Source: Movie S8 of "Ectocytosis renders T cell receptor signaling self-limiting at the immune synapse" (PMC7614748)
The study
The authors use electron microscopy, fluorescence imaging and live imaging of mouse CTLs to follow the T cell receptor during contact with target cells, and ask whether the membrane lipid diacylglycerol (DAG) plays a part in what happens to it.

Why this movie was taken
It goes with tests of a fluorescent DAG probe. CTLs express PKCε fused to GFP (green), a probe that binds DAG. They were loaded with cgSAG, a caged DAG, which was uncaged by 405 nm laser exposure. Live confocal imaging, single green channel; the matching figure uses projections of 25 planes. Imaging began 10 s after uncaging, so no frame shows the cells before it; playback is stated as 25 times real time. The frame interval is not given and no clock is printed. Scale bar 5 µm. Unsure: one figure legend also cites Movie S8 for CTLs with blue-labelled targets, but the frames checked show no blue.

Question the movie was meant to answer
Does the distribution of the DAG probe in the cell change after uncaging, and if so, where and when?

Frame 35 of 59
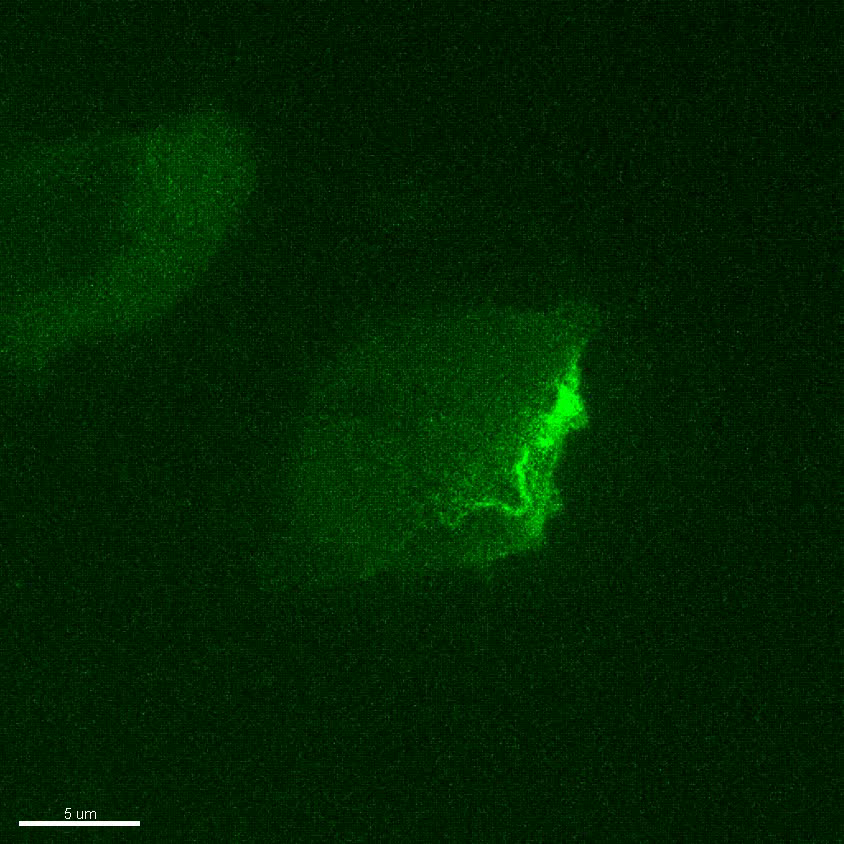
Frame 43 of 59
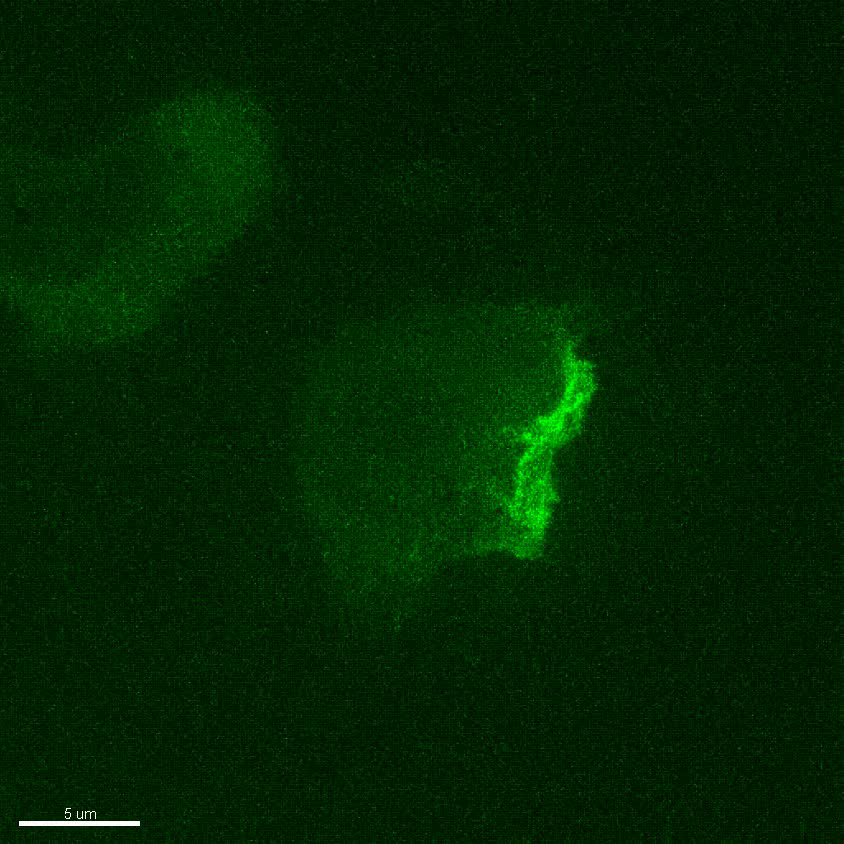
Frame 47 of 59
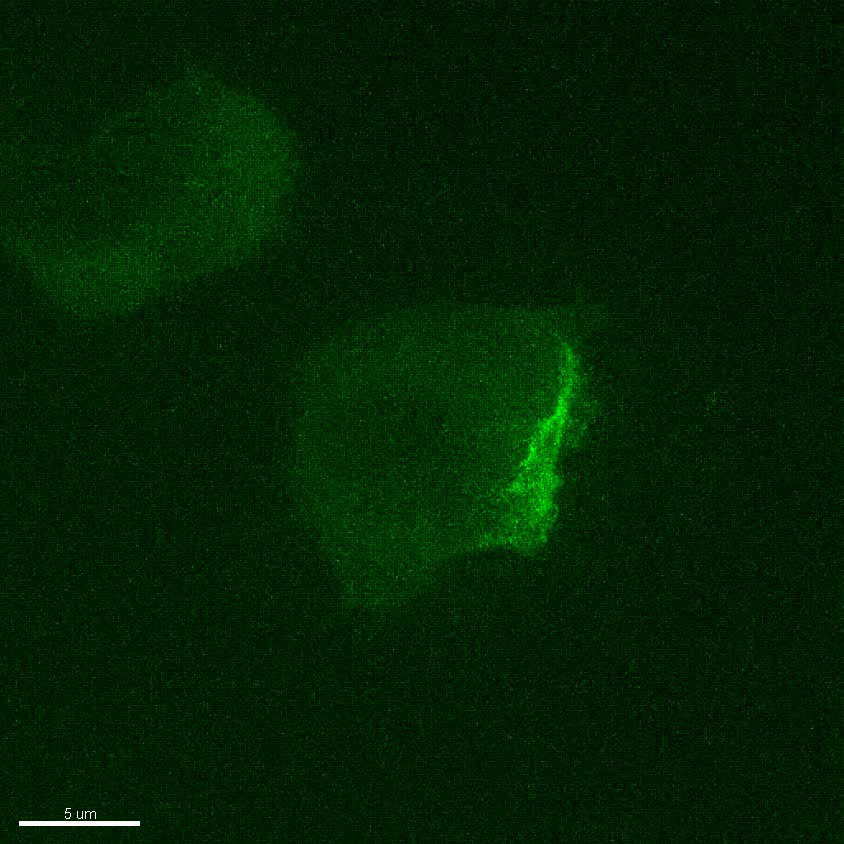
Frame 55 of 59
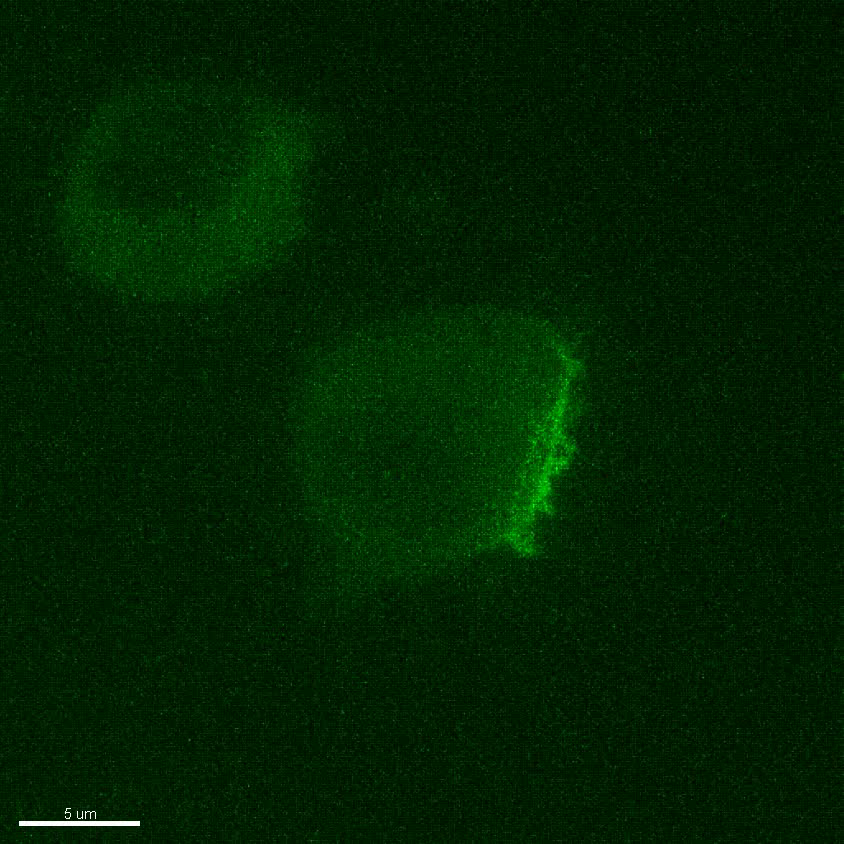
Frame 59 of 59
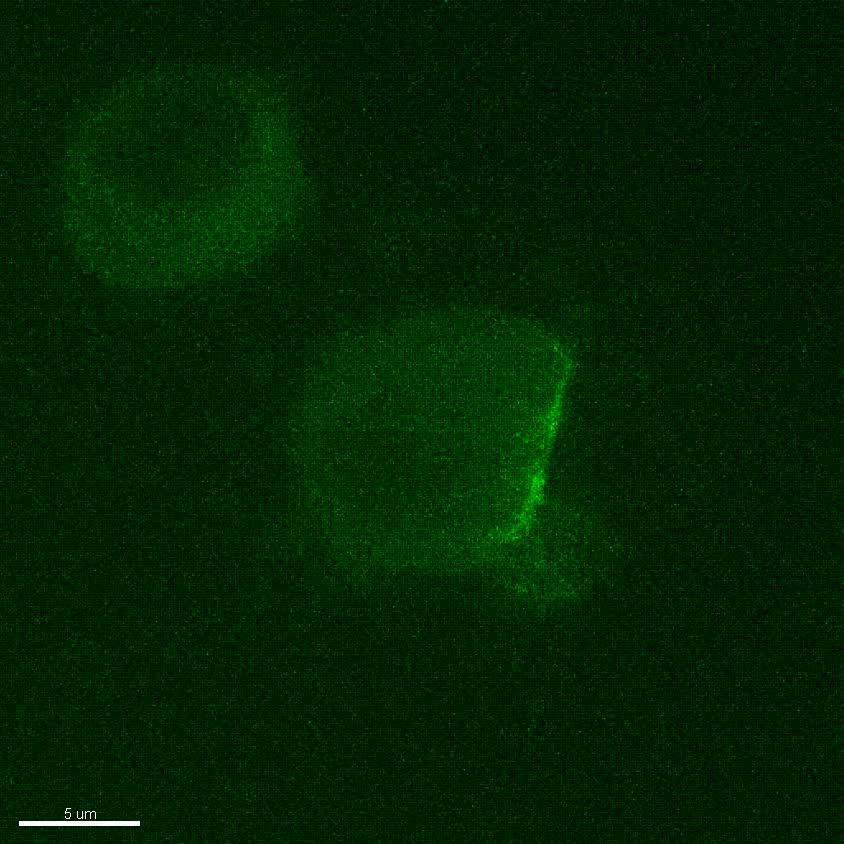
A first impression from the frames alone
A sharp boundary remains between the probe-rich line and faint lobes lying beyond it. Seen: a faint lobe lies outside the bright upper line, and at the end a lobe about 4 µm across spreads at the lower corner while the bright line continues across its base. The bright line is therefore not always the outermost labelled edge. Established: membrane lipids diffuse readily, so DAG should enter a continuous protrusion unless it is removed or confined, or the lobe is very young. Inference: the lobes could be new DAG-poor lamellae behind a diffusion or DAG-kinase boundary, a sheet passing under a fold, or a dim second cell abutting the flank.

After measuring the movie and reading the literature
Dim cell-edge sheets beyond a bright lipid-probe line
In one filmed killer T cell, two thin, dim flaps appear late beyond the bright probe-labelled edge; the flaps are real and most likely ordinary flat ruffles of the same cell, but whether the lipid itself is scarcer in them cannot be told from this movie.

What cannot be tested comes first: there is no membrane dye, no depth data and no exchange measurement, so lower lipid density cannot be told from less membrane per pixel.

A cytotoxic T cell loaded with caged DAG gathers its DAG probe into a bright strip along one flank. Late on, two dim flaps appear outside it, 2 of 2 as the first reader said, in one cell. A fixed box on the upper flap rises from about 17 to 39 grey levels in frames 47-49 and is back at 17 by frame 51; one on the lower corner goes from 7-9 to 24 by frame 59, while an empty box stays at 2-4. There are no splices and almost no saturation. The lower flap reaches about 10 µm2, and the bright line crosses its base, falling from 87 to 30 in 0.75 µm before a shelf. At 5 s per frame it is 15-20 s old when the movie ends.

The flaps belong to this cell: the lower unfurls from the cell's own bright spur, and the upper folds back into the line. The strip is not a single membrane throughout; in frames 22-33 it shows several strands, and the authors call it ruffling membrane. Upright or stacked membrane looks brighter than a flat sheet at equal density, a documented trap (PMC6679585). Earlier protrusions at the same corner, in the same box, were 0.24-0.28 of the line; the late flap is 0.22-0.29.

Three measurements go against this reading. Compared with the adjacent line, the late flap is slightly lower (0.18-0.26 against 0.26-0.29). Its absolute signal is about half that of the early protrusions. And the line has thinned from 1.16 to 0.54 µm by frame 59, leaving less room for folds.

Movie S9, one cell on a target without uncaging, also shows dim fans beyond a bright line, at 0.27-0.36 of it and not filling over about 54 s; brighter protrusions follow. So the pattern is not special to uncaging, and simple youth of the flap is a poor explanation. It does not separate geometry from confinement: DAG kinase α is reported to confine DAG at synapse edges (PMC5126041).

Fig. S9's 300 s panel shows the flap without comment; the text never mentions it, and figs 5, S6 and S10 do not address it. I judge ruffle geometry about 65% likely and true DAG confinement about 22%, on two cells. A membrane dye in 3D would decide.

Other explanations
1. DAG truly lower in the lobe, held by DAG kinase, turnover or a barrier: about 22%. For: step over 0.75 µm; narrow line at the end; with an assumed lipid D of 0.5-1 µm2/s a 2 µm continuous sheet would mix in 2-4 s, less than the lobe's 10-15 s; S9 fans stay dim for about 54 s; DGKα at the synapse edge is reported to confine DAG. Against: ratio overlaps that of earlier protrusions; the S9 profile is graded in several frames rather than one step; later S9 protrusions are brighter; the mechanism is untested.
2. Lobe too young to have filled: about 9%. For: still growing at the last frame. Against: fixed box 24.2 then 24.5 in frames 58-59; the diffusion estimate; the flat S9 fans.
3. Second, dim cell: about 3%. For: faint out-of-focus haze below the cell in frames 5-12. Against: the lobe starts at the cell's own spur and no body approaches.
4. Noise or display artefact: about 1%. Against: control box and steady background.

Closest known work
PMC6679585 (opened), nearest for my reading: filopodia, ruffles and folds make membrane probes look enriched without real enrichment. Same argument; differs in organism (C. elegans zygote) and lipid (PIP2), and there it was tested with membrane markers.
PMC5126041 (review, opened), nearest for the barrier reading: DGKα at the synapse periphery confines DAG to the centre. Differs: T cell-APC synapse after receptor signalling, not uncaged DAG and a free lamella.
PMC6162341 (opened): same laboratory; DAG rises across the CTL synapse, and a brighter peripheral phosphatidic acid signal was put down to accumulated membrane in lamellipodia. No DAG-poor lobe in the passages read.
PMC10077588 (opened): cgSAG uncaging and probe recruitment kinetics; no lamellar boundary in the passages read.
PMC4689489 (abstract only): DGKζ at membrane ruffles.
PMC7614748 (source, opened): displays the lower lobe.
Left as new: only the remark that dim flaps sit outside the probe line in this cell and in S9.

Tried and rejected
Noise or display artefact. Second cell moving in. My own first comparison of early and late protrusions, because the boxes differed; redone in a check with one box, three thresholds and a local line, which weakens it from "equal or higher" to "overlapping, slightly lower locally". My first claim that S9 protrusions brighten within one or two frames, since a check shows fans flat for about 54 s before that, and identity is not assured. Literature searches found no direct report of a DAG barrier at lamellae.

